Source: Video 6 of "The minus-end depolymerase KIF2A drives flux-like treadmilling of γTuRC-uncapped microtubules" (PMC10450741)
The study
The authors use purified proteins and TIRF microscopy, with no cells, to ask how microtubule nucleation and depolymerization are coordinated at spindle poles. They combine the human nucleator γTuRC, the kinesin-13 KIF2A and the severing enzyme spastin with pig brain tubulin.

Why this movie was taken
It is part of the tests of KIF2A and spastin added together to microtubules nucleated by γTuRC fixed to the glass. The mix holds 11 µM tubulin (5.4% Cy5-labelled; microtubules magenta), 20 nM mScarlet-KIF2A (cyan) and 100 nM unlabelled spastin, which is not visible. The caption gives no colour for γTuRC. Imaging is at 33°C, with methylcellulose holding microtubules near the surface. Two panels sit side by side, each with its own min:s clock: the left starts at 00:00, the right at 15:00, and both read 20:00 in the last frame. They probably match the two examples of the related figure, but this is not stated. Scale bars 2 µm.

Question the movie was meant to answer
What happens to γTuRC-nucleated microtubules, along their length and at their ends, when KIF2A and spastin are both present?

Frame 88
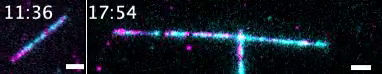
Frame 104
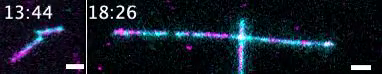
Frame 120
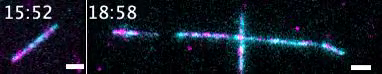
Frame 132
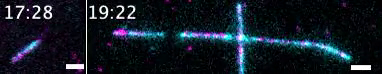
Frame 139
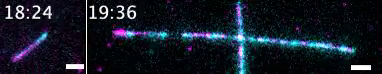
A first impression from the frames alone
Minus-end retreat nearly stops while the cut looks closed, then resumes when it reopens. The notes average this retreat to about 1 µm/min, but on the sheets it looks phased. The edge recedes roughly 1 µm between 17:54 and 18:26. Between 18:26 and 18:58, which includes the time the gap is invisible, it moves only about 0.1-0.2 µm. It then recedes again by about 1 µm up to 20:00. An end that merely abutted the new plus end, or lay beside it, should still be open to KIF2A. A pause limited to the closed period suggests, by inference, transient rejoining or shielding of the minus end by the arriving plus end. This would mean a cut can be temporarily healed even with a depolymerase present. A spontaneous pause is the main alternative.

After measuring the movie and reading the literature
Cut end slows, but healing is unproven
One cut microtubule's shrinking end appears to slow while its gap looks closed, but it also stalls with the gap open and the slowing is absent in the tubulin colour, so neither healing nor protection by contact is shown.

Missing test first: whether the lattice is continuous while the gap looks closed cannot be tested here, and the comparison over many cuts is unavailable. All that follows concerns one end of one microtubule.

After the cut, the inner piece regrows from its new plus end toward the new minus end that KIF2A erodes. With both channels summed, the reader's three phases hold: 0.91, 0.22 and 0.82 µm. Over the closed interval the end moved 0.10 µm in 22 s, or 0.15 µm after allowing for sliding of the outer piece.

Two measurements weaken the observation. The pause is clear in the KIF2A channel but absent in tubulin, whose edge lies about 0.5 µm further out after closure than before; sparse labelling may cause this. And resampling the open-phase movements yields so slow a stretch in 5-9% of draws. The slowing is suggestive, not established.

Two measurements weaken the link with closure. The edge stood still at f86-89 and at f128-133 with the gap open in both channels, the second beside a gap over 1.5 µm wide; and the slow phase began at f104-105, before closure. These stalls are shorter, 6 and 10 s, and the 10-s one could arise from noise if the true error is nearer 0.5 than 0.2 px.

One measurement speaks for the reader, and corrects my first draft. An earlier apparent closure at f91-95, filled in KIF2A but dark in tubulin, also coincided with a flat edge; the end jumped about 0.46 µm at f95-96 as the gap reopened. So 2 of 2 apparent closures overlap a stall, though both stalls started open and the first closure may not be a contact at all.

Other movies do not settle it. No contact episode was noticed in sampled frames of Videos 3, 5 and 7. Video 7's stall is confounded by sliding and Video 3's tracking is too noisy.

The paper plots this event in Fig. 5 B ii without comment on closure and describes heterogeneous minus-end loss in Fig. 3. Fig. S4 adds nothing on it. The nearest other paper opened concerns repair within spastin-damaged lattice.

Seen: phased retreat in the summed and KIF2A signals, stalls with the gap open, two apparent closures, sliding. Untested: cause. I favour stop-start erosion (60%), with shielding by the arriving plus end at 25% and true rejoining at 5%, since the inner piece soon shrank about 2 µm from the junction.

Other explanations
1. Shielding of the minus end by the arriving plus end without joining: about 25%. For: 2 of 2 apparent closures overlap a flat edge; loss resumed at once after the first. Against: both flat phases began while open; the first closure is seen only in KIF2A; retreat after the second resumed slowly (f121-124 flat); the second pause is absent in the tubulin channel.
2. True temporary rejoining: about 5%. For: second gap invisible in both channels at about f111-117. Against: the inner piece shrank about 2 µm from the junction at f118-122. Lattice continuity is untested.
3. Edge-reading artefact: about 10%. The end is invisible when closed, channels disagree, label is sparse, and f90-91 are dim in the whole field, possibly defocus. No duplicate frames.
4. Fragment sliding: real (about 1.5 px inward, f94-110), but it raises the closed rate only from 0.26 to 0.41 µm/min, so it contributes without explaining the pause.

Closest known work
PMC10450741 (opened; source): plots this event and reports heterogeneous minus-end loss; does not relate retreat to closure.
PMC13229199 (opened, passages): nearest other paper opened. Spastin damage is refilled by GTP-tubulin, and newly severed plus ends are stabilized and regrow; minus ends are stable there without a depolymerase. It concerns repair within a lattice, not contact of separated ends.
PMC4999061 (not opened, abstract): end-to-end annealing of taxol-stabilized microtubules.
PMC7280784 (not opened, abstract): CLASP-assisted lattice repair.
Left as new: only the untested possibility that an abutting plus end slows KIF2A at a cut minus end.

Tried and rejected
Withdrawn from my first draft: that the first closure at f92-94 gave no protection. By channel, the edge was flat through it and jumped at f95-96, on reopening. Also withdrawn: V7 and V3 as clean support. V7's 0.7-px window in 24 s falls while its lattice slid by about 1.6 px toward the minus end; V3's 24-s displacements reach -1.8 px at the 5th percentile, so its 33% slow windows are within tracking noise.
Rejected methods: kymograph without drift correction; fits where no gap resolves (f79-83, f92-94 and f109-118 in the sum); straight-line extrapolation across phases; overlap by doubled brightness (inconclusive).

